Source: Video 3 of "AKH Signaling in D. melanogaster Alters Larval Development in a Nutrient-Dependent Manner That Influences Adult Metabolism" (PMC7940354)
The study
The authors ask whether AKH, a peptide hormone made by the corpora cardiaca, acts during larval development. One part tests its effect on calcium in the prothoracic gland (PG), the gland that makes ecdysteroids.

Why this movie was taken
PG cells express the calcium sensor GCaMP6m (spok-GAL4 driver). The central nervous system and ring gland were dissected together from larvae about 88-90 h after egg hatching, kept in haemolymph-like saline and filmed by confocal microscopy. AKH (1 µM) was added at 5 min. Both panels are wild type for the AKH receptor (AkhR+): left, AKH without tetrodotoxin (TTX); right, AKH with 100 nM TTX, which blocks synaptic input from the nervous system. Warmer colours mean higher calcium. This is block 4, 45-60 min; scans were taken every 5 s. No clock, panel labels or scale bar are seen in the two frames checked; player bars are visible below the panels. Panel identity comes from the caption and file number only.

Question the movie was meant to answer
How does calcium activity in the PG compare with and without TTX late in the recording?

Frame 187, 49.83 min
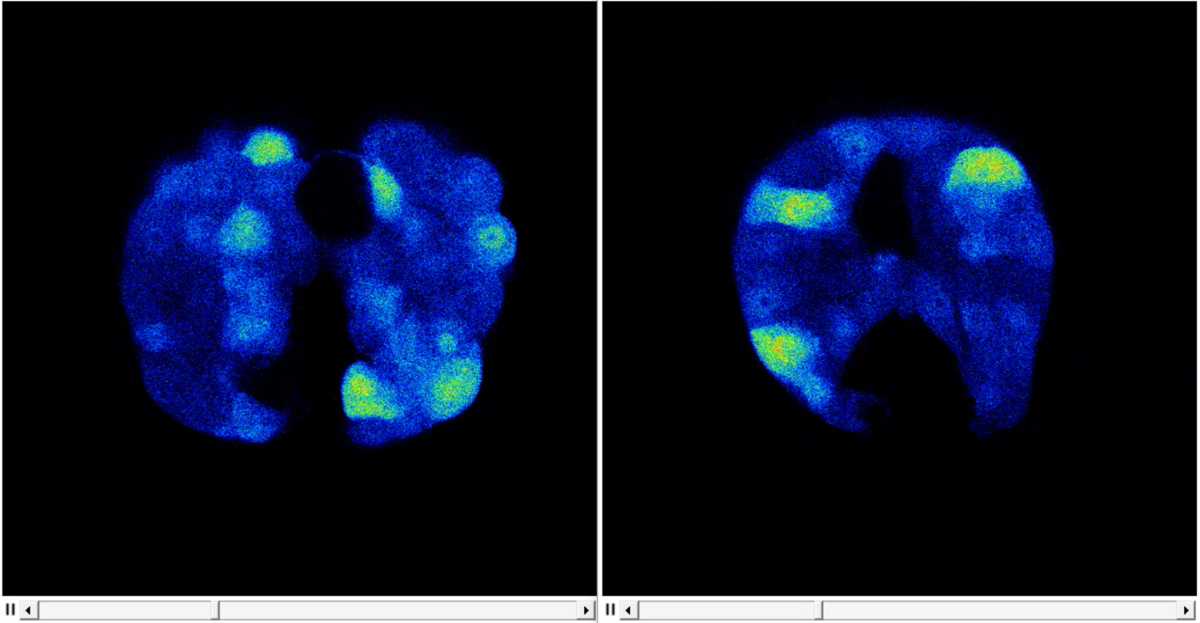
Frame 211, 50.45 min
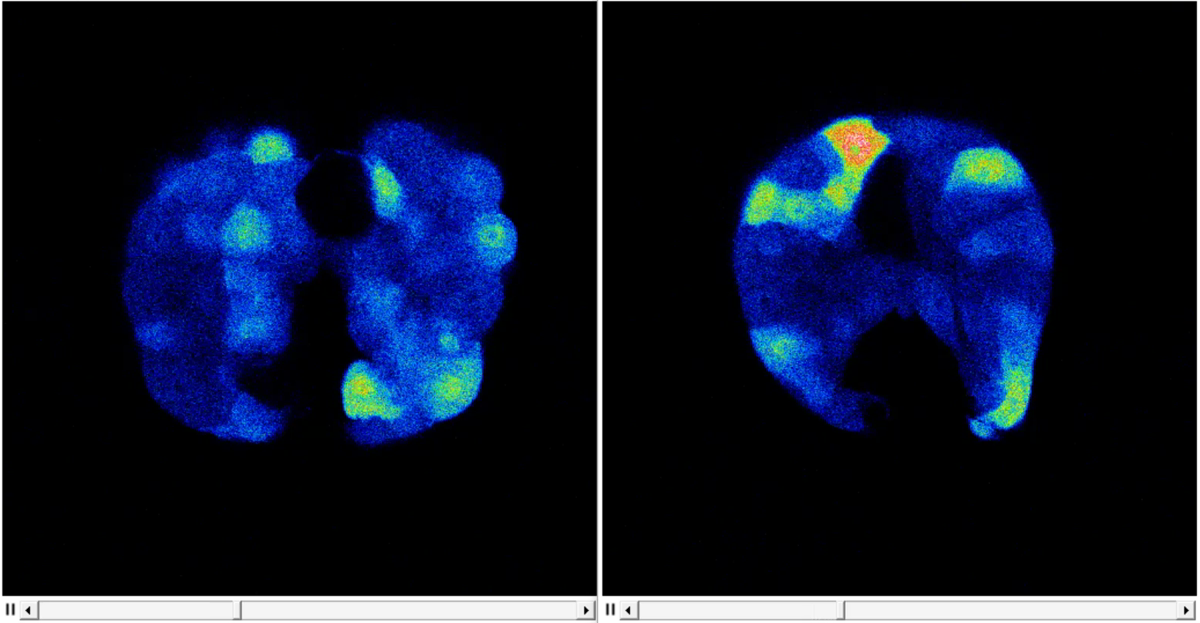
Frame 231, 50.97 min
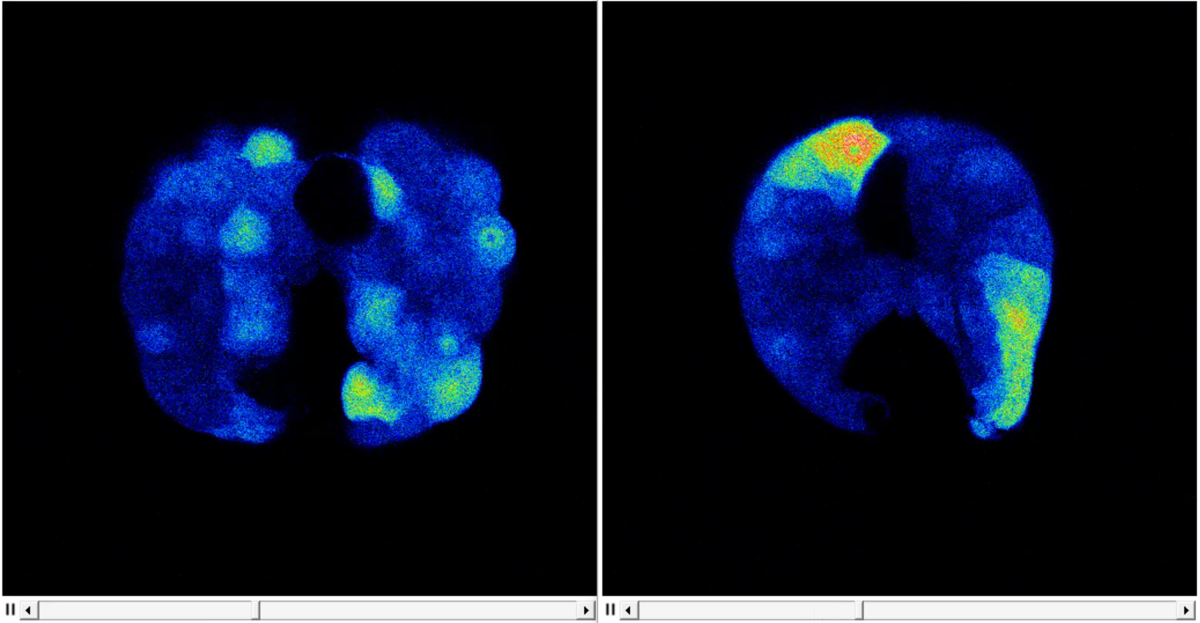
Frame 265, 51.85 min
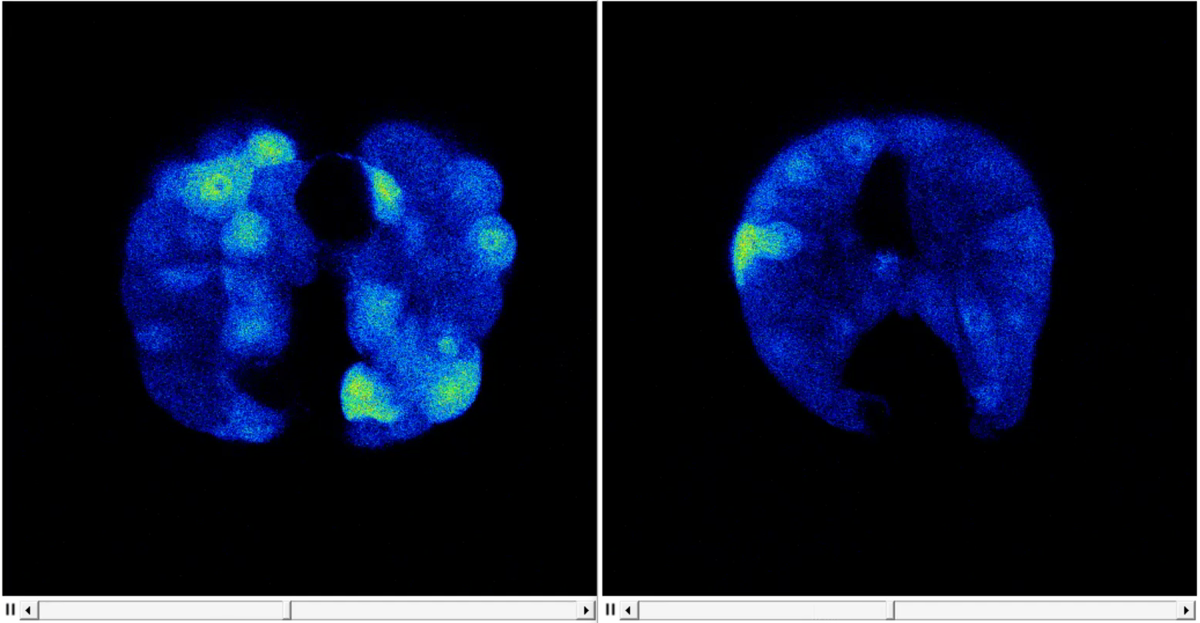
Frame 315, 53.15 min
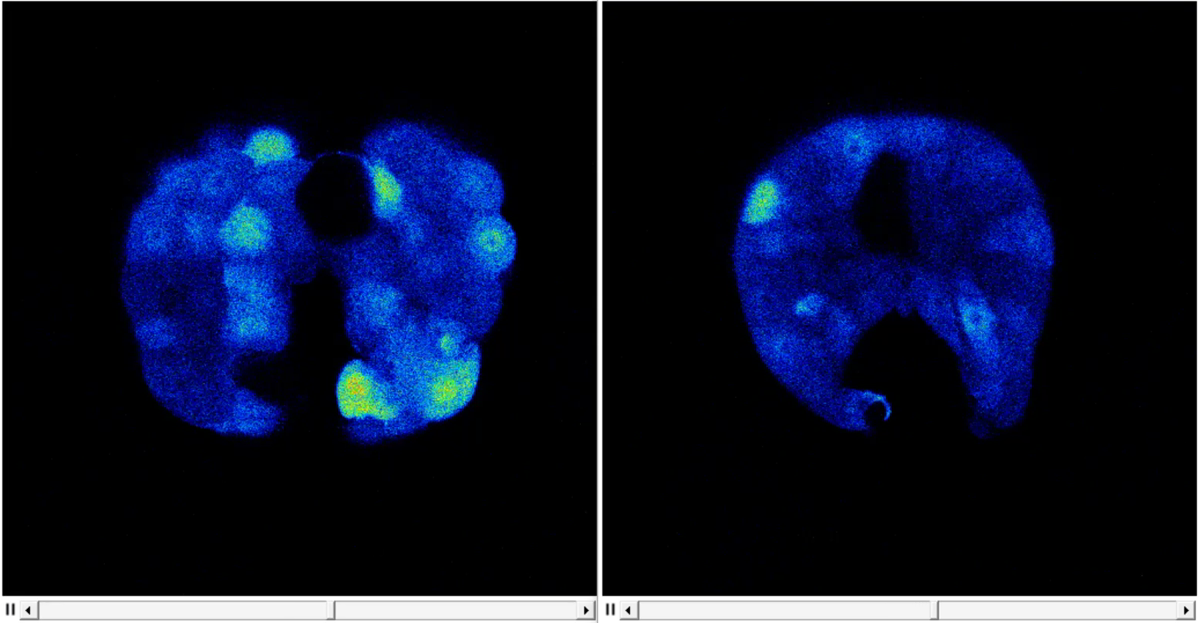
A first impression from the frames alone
The same three-step route is used twice, but its last cell answers explosively once and gradually once. Near 50 min the inner cell of the upper pair is high, the small gap cell follows, and the upper ringed cell jumps to the strongest level. Near 57-59 min the pair, the same gap cell and then the ringed cell rise in that order again, but the ringed cell now climbs slowly to a moderate level. The ringed cell's lateral neighbour fires only after the explosive response. When the edge cell of the pair fires without its inner partner, at 52.7-53.1 and 54.8-55.3 min, neither the gap cell nor the ringed cell follows. The inner cell may therefore gate the route, and onward spread may need a strong response in the ringed cell. The notes describe both episodes without linking them.

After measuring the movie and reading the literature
Calcium crosses gland cells fully, or fizzles
In one fly steroid gland with its nerve input blocked, calcium pulses twice appeared along the same short chain of cells, and the last cell answered once with a full spike and once with only a small slow bump; small bumps elsewhere in this gland also tend to come just after a neighbour's spike.

What cannot be tested comes first: there is one TTX gland, one block, one optical plane and no perturbation. Cause and mechanism are therefore inferred.

The reader saw a chain of cells light up twice with a very different last step. I converted colours to a monotone scale and measured each cell. Near 50 min the inner cell rises, then the gap cell, the ringed cell and its lateral neighbour, as an ordered front over about 77 s. Near 57-58 min inner, gap and ringed cells rise in that order again. The ringed cell climbs 142 units in 14 s the first time and 34 in 80 s the second; the neighbour follows only the first. In 3 of 3 complete edge-cell events without the inner cell, almost nothing happens downstream.

Two corrections matter. The edge cell does not lead and cycles alone. The second ringed response has a small part with the gap cell and a larger later part that matches another round cell (R2 0.70 against 0.06). A line profile argues against glow, but an out-of-plane source is possible.

Is this general in the gland? Adjacent regions fire 5-60 s apart more than shuffled trains. Small events fall near a neighbour's full spike in 26 of 47, 19 of 37 and 29 of 56 cases for three segmentations; one is borderline (p = 0.051) and about half of small events have no such spike. Four hand-chosen pairs show both large and small follower responses. In them, weak responses also went with slightly weaker senders on average, and across the gland the sender was larger at the full response in 22 of 37 comparisons. So I cannot say whether sender or receiver decides, and I withdraw that claim.

The best reading is local spread between excitable neighbours, about 65% likely. The inner cell as gate stays open: 2 of 2 events, circular-shift value 0.10, chosen after viewing. Onward spread needing a strong spike rests on one case each way. Intervals of about 6-7 min elsewhere leave chance alignment open.

The source paper counts spikes per block and plots more with TTX; I found nothing on spread between cells. The nearest opened paper models wing discs, where closeness to threshold sets how far calcium spreads; discs also show repeated paths and AKH drives fat-body waves. What remains new is the case in the prothoracic gland, and the unread 2015 paper may cover it. Next: other TTX blocks, volume imaging, and innexin knockdown in the gland.

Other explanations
1. Independent rhythms falling into step, about 15% for the named chain. For: edge cell cycles alone; intervals of about 6-7 min recur far away, left lateral cell at 49.1 and 56.1, limb at 50.87 and 57.1 min. Against: within-cell fronts and the gland-wide excess of lagged neighbour pairs.

2. Source out of plane, about 15%, can coexist. For: one optical section; the larger second ringed hump follows a different round cell in time. Against: episode 1 enters from the gap side. Volume imaging cannot be done here.

3. Glow or colour scale, under 5%. Against: dip in the line profile and flat control cells; 142 against 34 survives a monotone scale. Some small events in other regions could still be glow, as only the ringed cell was checked.

4. Response set by sender strength or speed: open. For: gap slower and smaller in episode 2; weaker senders on average in the 4 hand pairs. Against: 22 of 37 comparisons only, and the tiny cell's largest rise gave a partial answer.

5. Recovery of the receiver after a large spike: cannot tell. Order strong then weak fits for the ringed cell; the top cell has weak responses both before and after its strong one.

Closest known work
Nearest, opened: PMC8601605, wing disc model and data: initiator cells and standby cells; closeness to threshold sets whether calcium stays local or spreads. Same logic; different tissue.
PMC5317010, opened: imaginal discs with confined spikes and regenerative gap-junction waves whose paths repeat; also waves in fat body, epidermis and trachea. A search for ring gland or prothoracic found only other tissues.
PMC11696257, opened: AKH drives waves in larval fat body, with several local pacemakers ex vivo. Same hormone, other organ.
PMC2928752, not opened: astrocyte model of gap-junction calcium waves.
Left as new: local spread with full and small follower responses in one prothoracic gland under AKH and TTX. Yamanaka et al. 2015, cited by the source for PG calcium spikes, was not found in the search and not read, so this may already be described.

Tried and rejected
Receiver state outweighing sender strength: withdrawn after a check and the sender values in checks. Inner cell as a proven gate: unproven (n = 2, shift 0.10). Edge cell as first step: it lags in episode 1 and cycles alone. One gradual ringed response: it has two parts. Glow for the ringed cell: rejected by line profile. Drift, bleaching and saturation: small. Tiny-to-top correlations: amplitude 0.8, rise time -0.6, slope -0.4, n = 4, not conclusive. Other TTX blocks: none released. First colour-map attempts failed (a check memory, a check overflow) and were replaced; the unique-scan list of a check was kept.

